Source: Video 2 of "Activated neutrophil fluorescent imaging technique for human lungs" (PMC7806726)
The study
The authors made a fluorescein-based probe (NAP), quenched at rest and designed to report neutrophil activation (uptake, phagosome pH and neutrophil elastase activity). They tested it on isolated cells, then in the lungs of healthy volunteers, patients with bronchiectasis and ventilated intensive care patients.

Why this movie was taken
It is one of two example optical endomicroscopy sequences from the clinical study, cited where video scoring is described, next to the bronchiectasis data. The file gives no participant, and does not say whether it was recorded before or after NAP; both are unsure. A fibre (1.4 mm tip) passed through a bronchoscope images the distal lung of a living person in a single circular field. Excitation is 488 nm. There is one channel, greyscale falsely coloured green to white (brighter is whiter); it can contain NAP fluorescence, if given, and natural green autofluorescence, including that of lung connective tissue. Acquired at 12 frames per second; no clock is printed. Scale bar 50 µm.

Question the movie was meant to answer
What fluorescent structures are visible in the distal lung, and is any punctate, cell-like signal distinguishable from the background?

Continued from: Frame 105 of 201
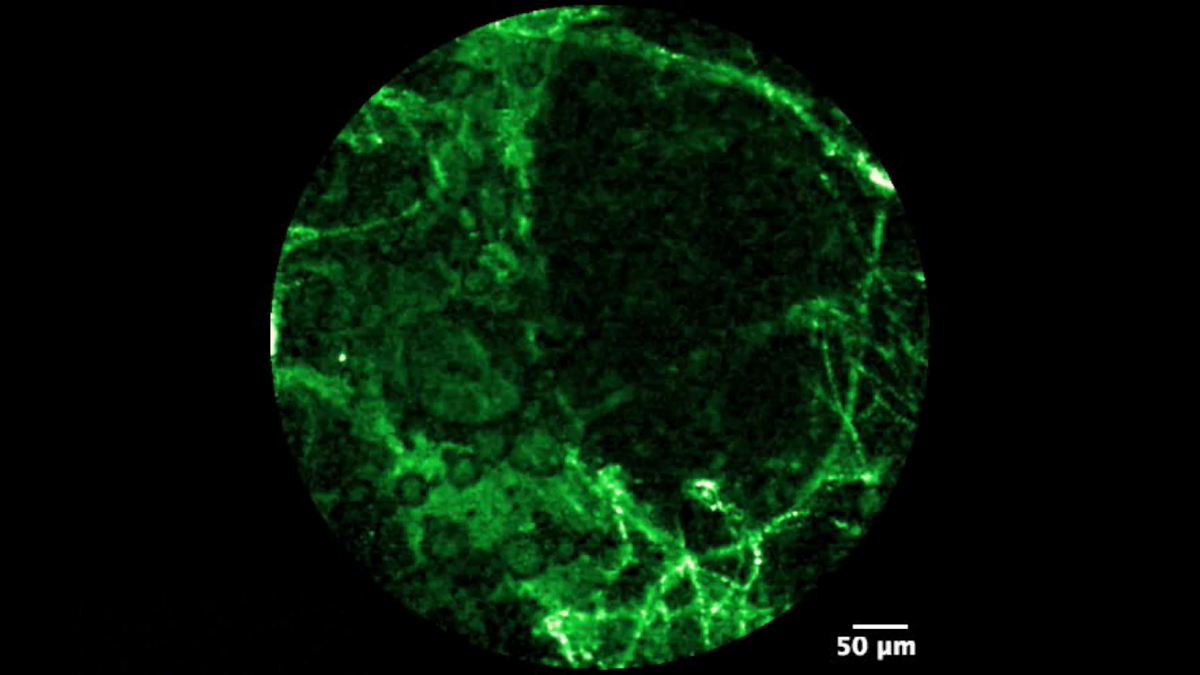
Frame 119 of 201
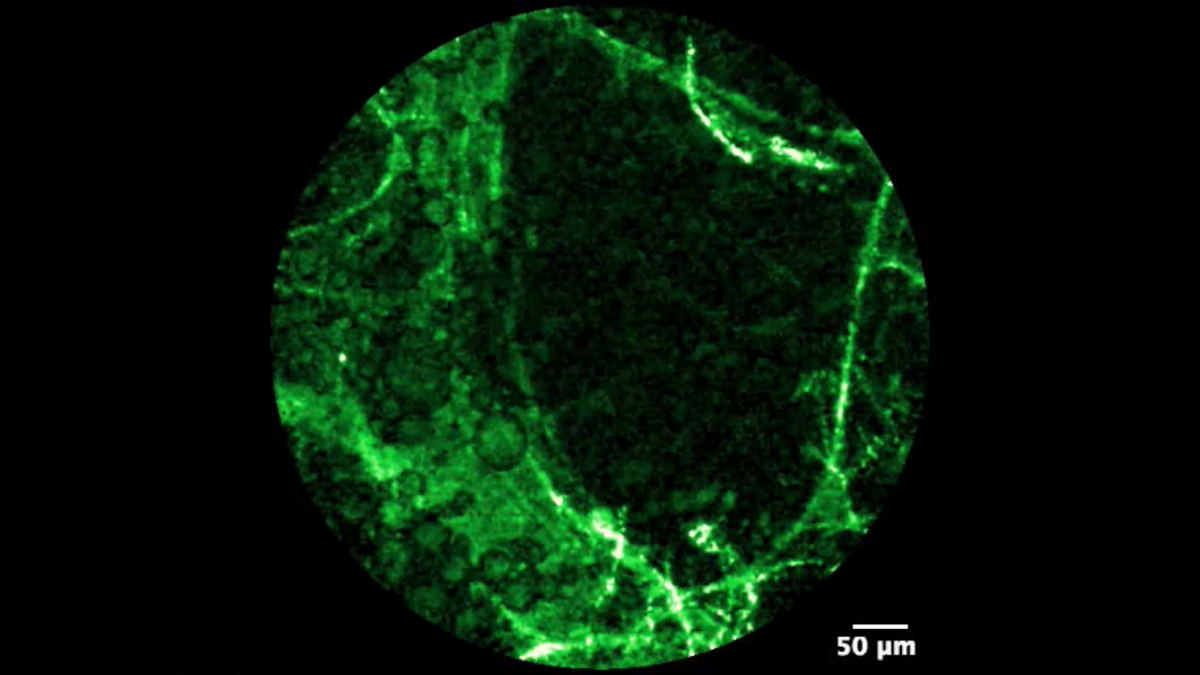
The walls of the large airspace part further along its long axis over about 0.6 s. After an early jump the tissue slows, then speeds up in the last quarter second: one border and the opposite fibre junction both slide about 15–20 µm, partly together, while parting by roughly 20 µm. Inflation or tip pressure could stretch the walls this way. One side sharpens into a straight beaded fibre ending in a triangular junction, and the other into a thin curved edge, as taut elastin at an alveolar or duct wall would. A change in optical depth probably contributes, since bright strands appear abruptly.

The hazy material beside the airspace probably is fluid holding bubbles or droplets. Its rounded, dark-rimmed profiles include one about 115 µm across, far too big for a cell, which disappears late, by collapse, merging or leaving the section, while a profile about 45 µm wide rounds up nearby. This weakens the macrophage reading further, though smaller profiles remain uncertain.

The granular knob still moves with its strand, and the fixed spot persists; no neutrophil is identifiable.

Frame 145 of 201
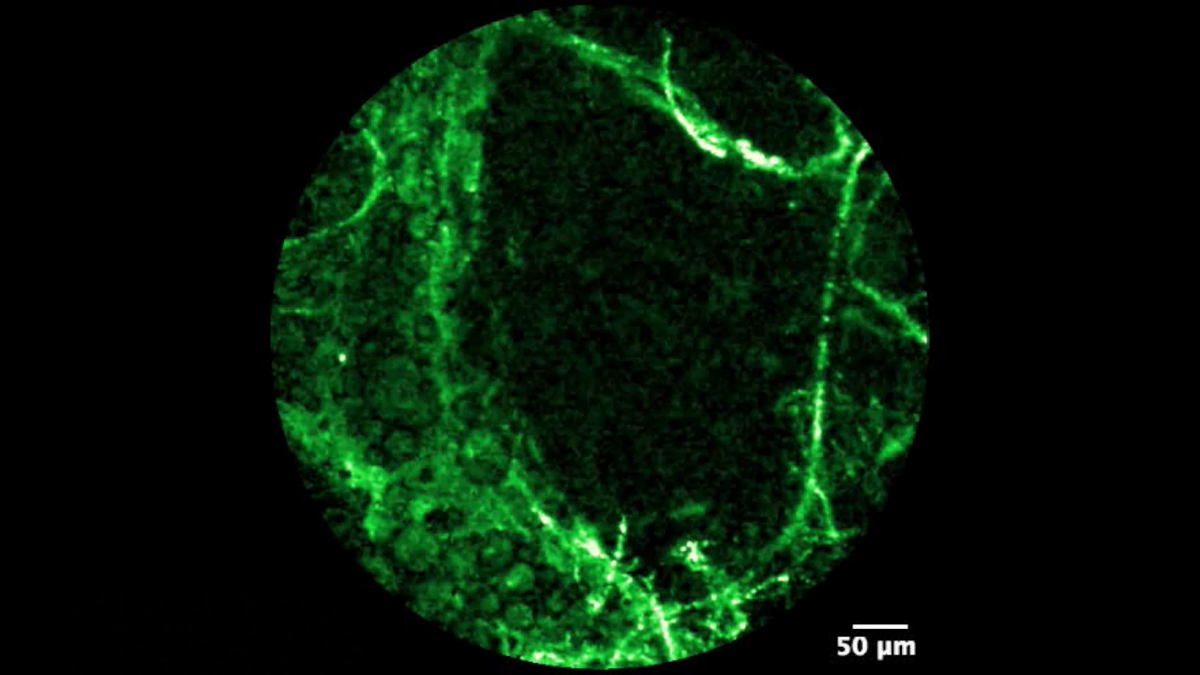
The lung scaffold drifts as one piece over about 1.1 s, roughly 20–25 µm and mainly in the first half, then settles. The curved fibre band at one end of the airspace and the triangular junction at the other move the same way, keeping their separation to within about 5 µm, so the earlier stretching has essentially stopped. The slowing fits a breath phase ending or the tip settling.

The curved band now meets the straight elastic fibre at a corner and forms a scalloped rim, probably shared with the neighbouring airspace. The thin opposite edge fades and haze clears from the triangular junction, so optical depth is probably changing too.

The fluid-like material keeps its many rounded profiles, and the 45 µm one moves with the adjoining wall, as bubbles trapped in a lining film would. Smaller profiles could still be macrophages.

The granular knob shows a stalk midway, strengthening the coiled-fibre reading. A faint 7 µm spot beside the curved band is neutrophil-sized, but it could be a fibre end, so no neutrophil is identifiable.

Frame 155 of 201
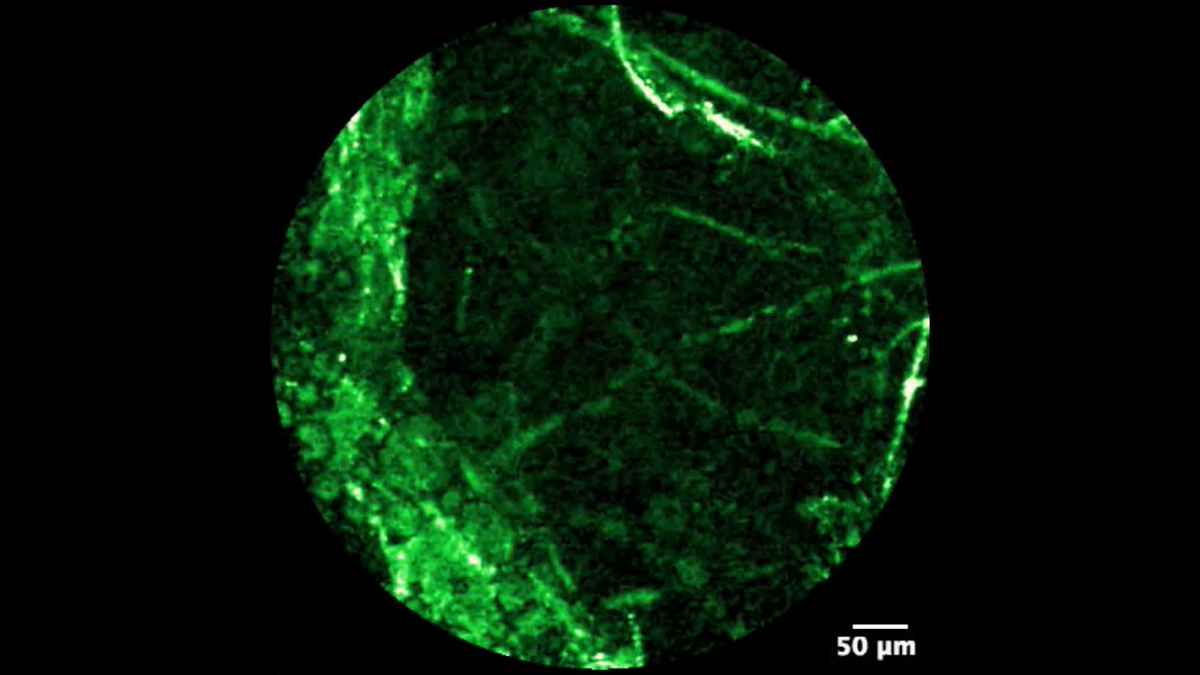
The lung walls spread apart in every direction within about a sixth of a second, after nearly resting for roughly a quarter second. The curved fibre band moves about 60 µm, the fluid-like border about 70 µm outward and the straight fibre's side at least as far the opposite way, so the airspace widens from roughly 310 to 450 µm. The tip probably pressed in, or a breath inflated the lung; pure sliding could not move opposing borders apart.

Thin straight strands now cross the formerly empty space in an X. They are probably elastic fibres in the far wall coming into section, which favours a change in depth alongside spreading. The curved band also splits from a strand behind it and no longer meets the straight fibre, so the scalloped corner was probably overlapping fibres.

The hazy material brightens and becomes streaked, its rounded profiles less distinct, as fluid or wall squeezed aside might.

A compact new spot, about 6 by 9 µm, lies inside the airspace. It is neutrophil-sized and the best candidate so far, but a fibre end or debris would look the same.

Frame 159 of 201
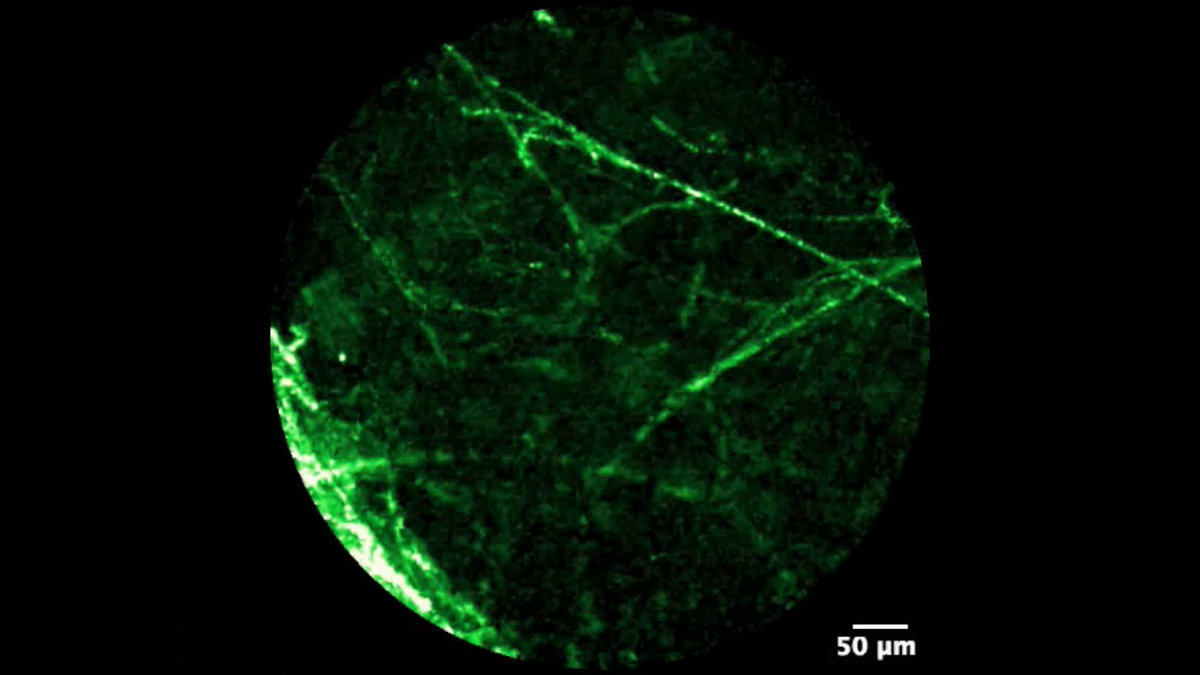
The far wall of the airspace comes into section in two abrupt steps, each between successive images, within about a sixth of a second. In the first, the borders move outward: the bubbly material gives way to a thin, smooth-edged septum with a dense elastic band behind it, and a few rounded profiles persist beyond the septum. In the second, a beaded fibre about 500 µm long and a branching mesh fill the formerly dark space.

The oblique strand of the earlier X sharpens into a bundle while one end stays nearly in place, supporting my far-wall reading and pointing to a depth change more than sliding. The tip pressing inward or a breath could cause it. In lung generally, such a net of fine elastin carries recoil across alveolar walls.

The neutrophil candidate is gone from its place; a similar spot about 70 µm away in the first step may be the same object, but it too vanishes, so its identity stays open. The fixed optical-fibre spot remains.

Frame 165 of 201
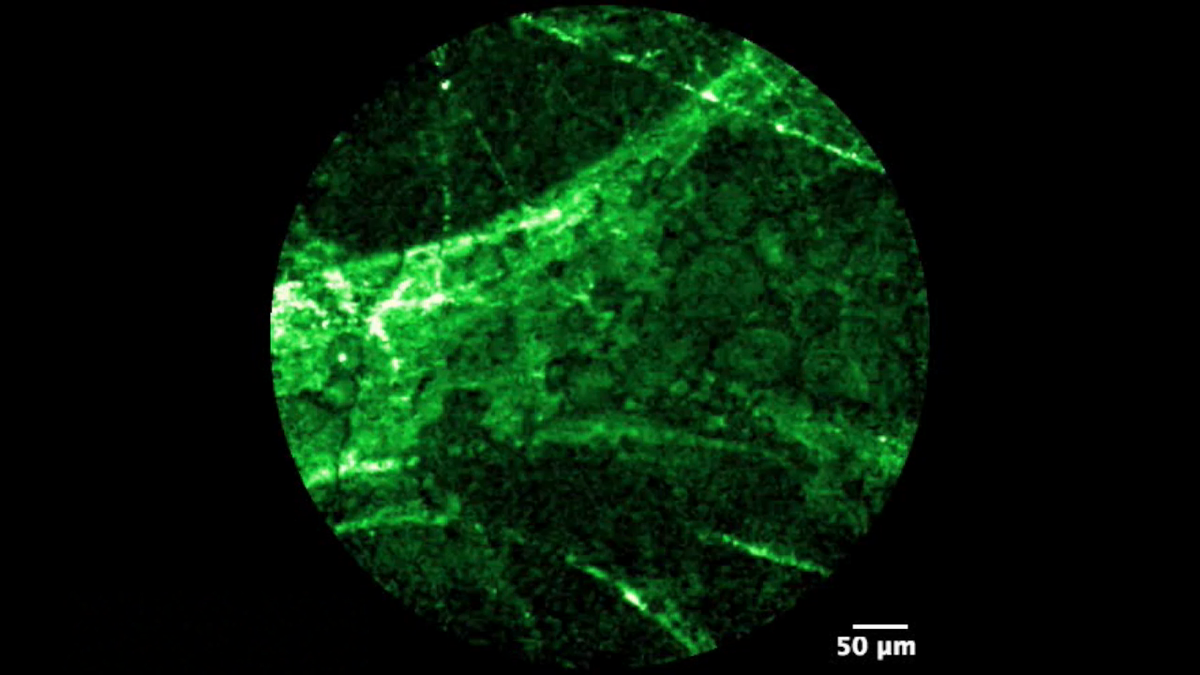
The fibre tip passes from open elastin net into wall or fluid-filled lung in three abrupt steps over a quarter second. First, the net sharpens into a nearly complete beaded frame about 250 by 300 µm, probably an alveolar or duct mouth, so more than far-wall mesh was present. Next, beaded fibres lie only near one edge while a hazy sheet spreads across the middle. Finally, a dense, smooth-edged band brightens along that sheet, probably a septum. Its lower strands hardly move in this last step, which favours a depth change, perhaps from tip pressure or breathing, over sliding.

Rounded profiles return in the haze, about 15–65 µm wide. The largest fit bubbles in fluid, but some are evenly bright inside, which air would not be; droplets are possible, and smaller ones could be macrophages.

A bright 8 µm spot sits on a fine beaded strand, so it may be an elastin bead. The optical-fibre spot persists; no neutrophil is identifiable.

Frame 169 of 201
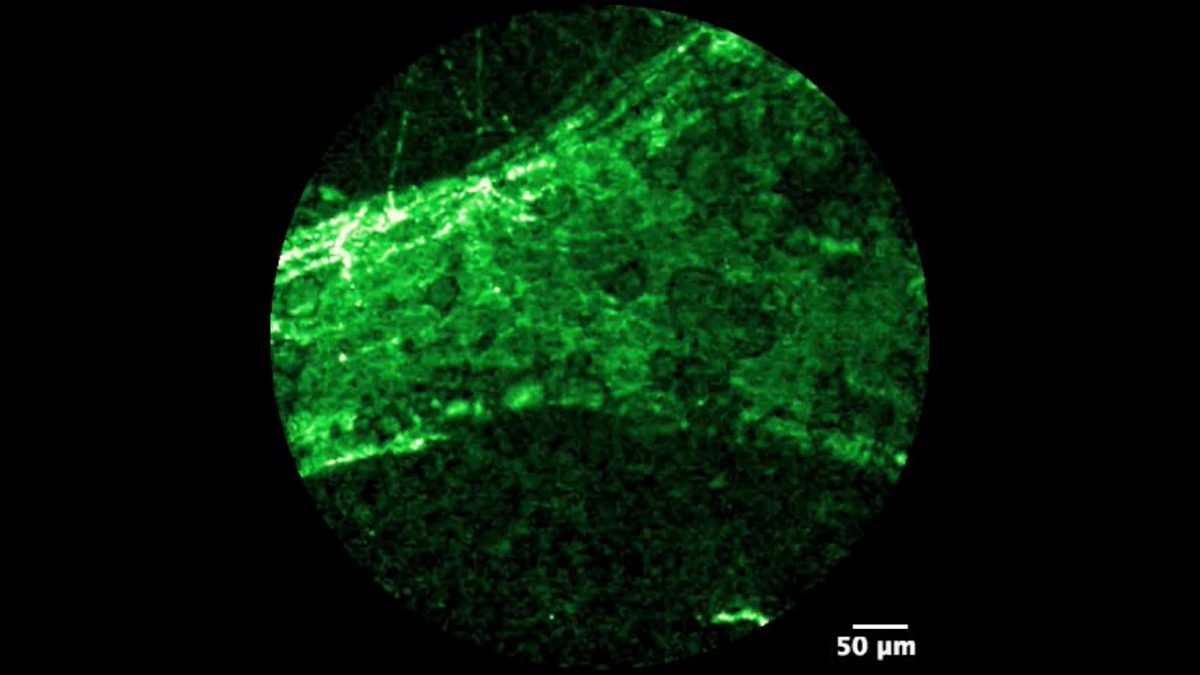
The lung slides past the fibre tip in two quick steps within about a sixth of a second. The bright branched elastin in the septum travels roughly 30 and then 45 µm, carrying a fine anchored strand with it, so true sliding now adds to the depth change I favoured earlier.

The septal edge resolves into several nearly parallel strands and the haze becomes streaked, as tissue under tension might. A long fibre first borders the opposite dark space; then a smooth arched margin replaces most of it. The hazy region between the two airspaces is now about 220–240 µm thick, far thicker than one alveolar wall, so it is probably tissue seen obliquely, a broader septum or fluid. The arch could be a taut rim or a liquid meniscus.

Round profiles near 90 µm appear midway, and one of similar size is still outlined at the end; they are droplets or bubbles rather than cells. Evenly bright ovals 25–30 µm long on the arched margin could be macrophages. The optical-fibre spot persists, and no neutrophil is identifiable.

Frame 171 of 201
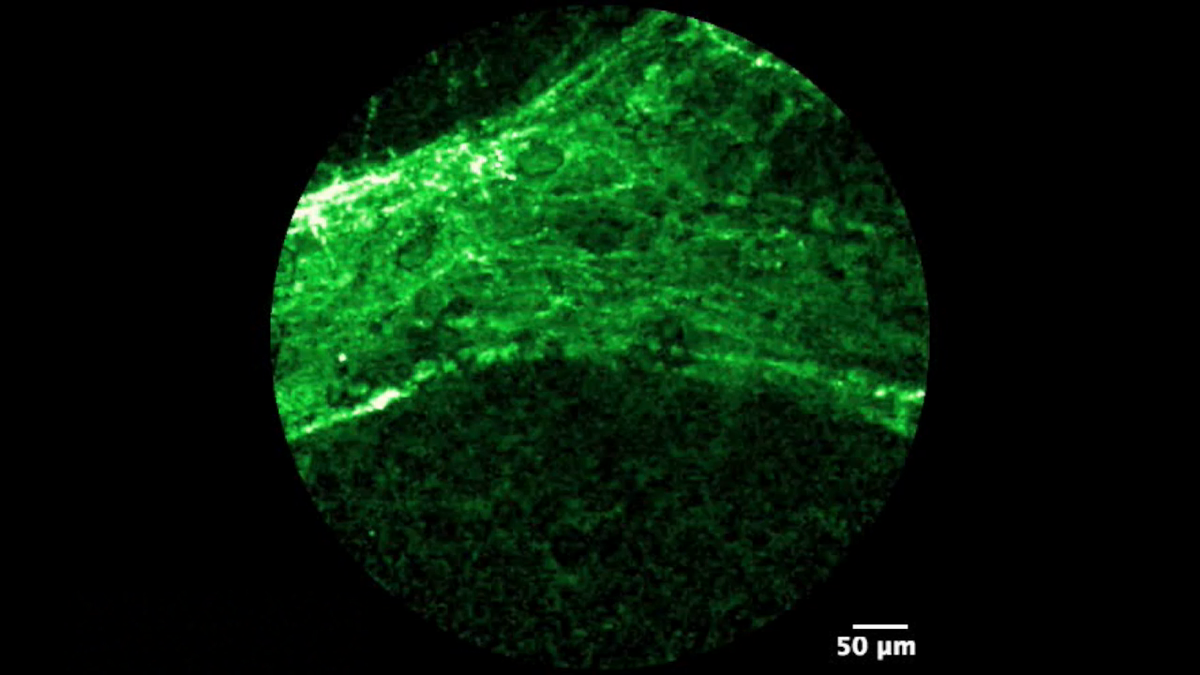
The lung sheet between the two airspaces makes another passive slip between two successive images, about a twelfth of a second apart. Its branched elastin, embedded rounded profiles and arched margin all travel roughly 35–50 µm in a similar direction, so it moves largely as one piece. It thins by about 20 µm toward one side but not near its middle, so slight tilt, strain or a small depth change, driven by breathing or tip contact, could explain the difference.

Fine, nearly parallel strands now run through the haze and along the arch, and the last 90 µm ring is lost among them. This favours a fibrous wall seen obliquely and a taut tissue rim over the liquid meniscus I offered. One sharply rimmed oval, about 43 by 30 µm and filled as brightly as its surroundings, is carried with the sheet; it could be a small vessel in section or a trapped droplet.

The bright ovals give way to smaller grains along the rim, weakening the macrophage reading, unless cells left the section. The optical-fibre spot stays fixed; no neutrophil is identifiable.

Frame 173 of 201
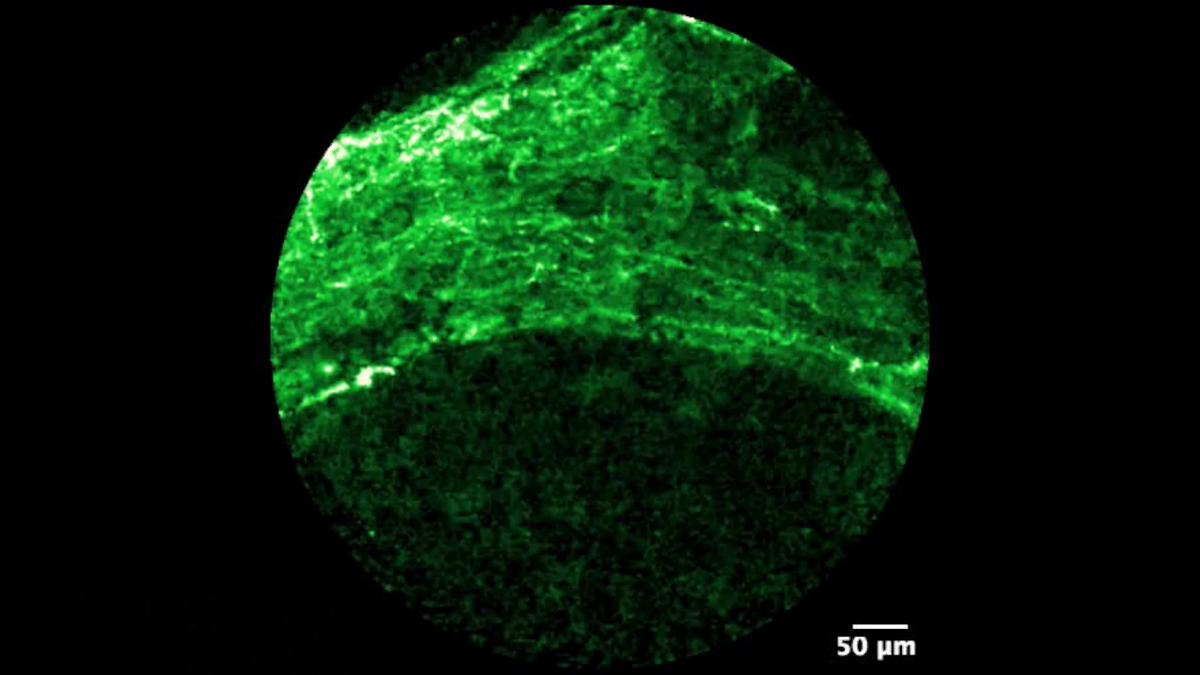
The lung sheet between the two airspaces slips again as a mainly passive slide, between two successive images about a twelfth of a second apart. Its bright septal elastin and embedded profiles travel roughly 30–40 µm, while the arched margin moves about 25–30 µm the same way. The sheet therefore widens by perhaps 15 µm, as an elastic wall relaxing or a slightly different section depth would allow.

Depth has probably changed too: the sharply rimmed 43 µm oval is lost from its expected place, while a nearby dark patch now shows a clearer rim about 45 µm wide. Small vessels cut obliquely or trapped droplets both remain possible. Grains along the arch give way to a smoother, layered edge, further favouring elastic fibres over a row of macrophages.

A compact 7 µm spot near the arch vanishes from its place; a softer spot lies about 15 µm away, against the tissue's movement. It could be a mobile cell, debris or another rim grain, so no neutrophil is identifiable.

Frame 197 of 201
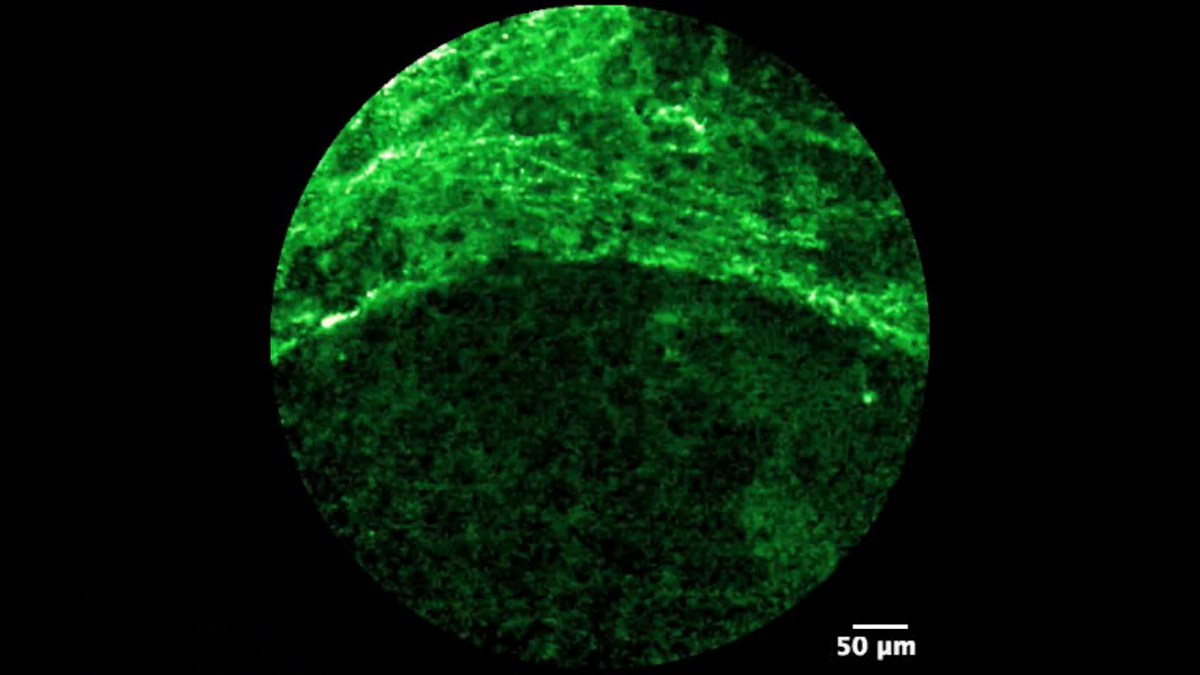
The lung sheet glides past the fibre tip for about 1 s, without the earlier lurches, and slows at the end, as at the close of a breath phase or when tip contact settles. Its interior travels roughly 70–90 µm but the arched rim only about 60 µm, so the layers are shearing, the wall is stretching, or the section is shifting in depth. The dense septal elastin is carried to the field edge, while a curved fibre within the sheet sharpens.

The dark oval, about 40–60 µm wide, stays embedded as its outline changes. That favours a small vessel or other lumen cut at changing levels, though a trapped droplet remains possible.

A compact spot, about 8 µm wide, enters the dark airspace about halfway through and moves in nearly the tissue's direction, slowing with it, but travels about 55 µm while the nearby rim moves only about 35 µm. Unlike the fixed optical-fibre spot, it belongs to the lung, loosely coupled to that rim or at another depth. A faint thread seems to run from it toward the rim by the end, so a fibre tip is as likely as a cell. A neutrophil, small macrophage or debris would also fit, and passive drift says nothing about activation.

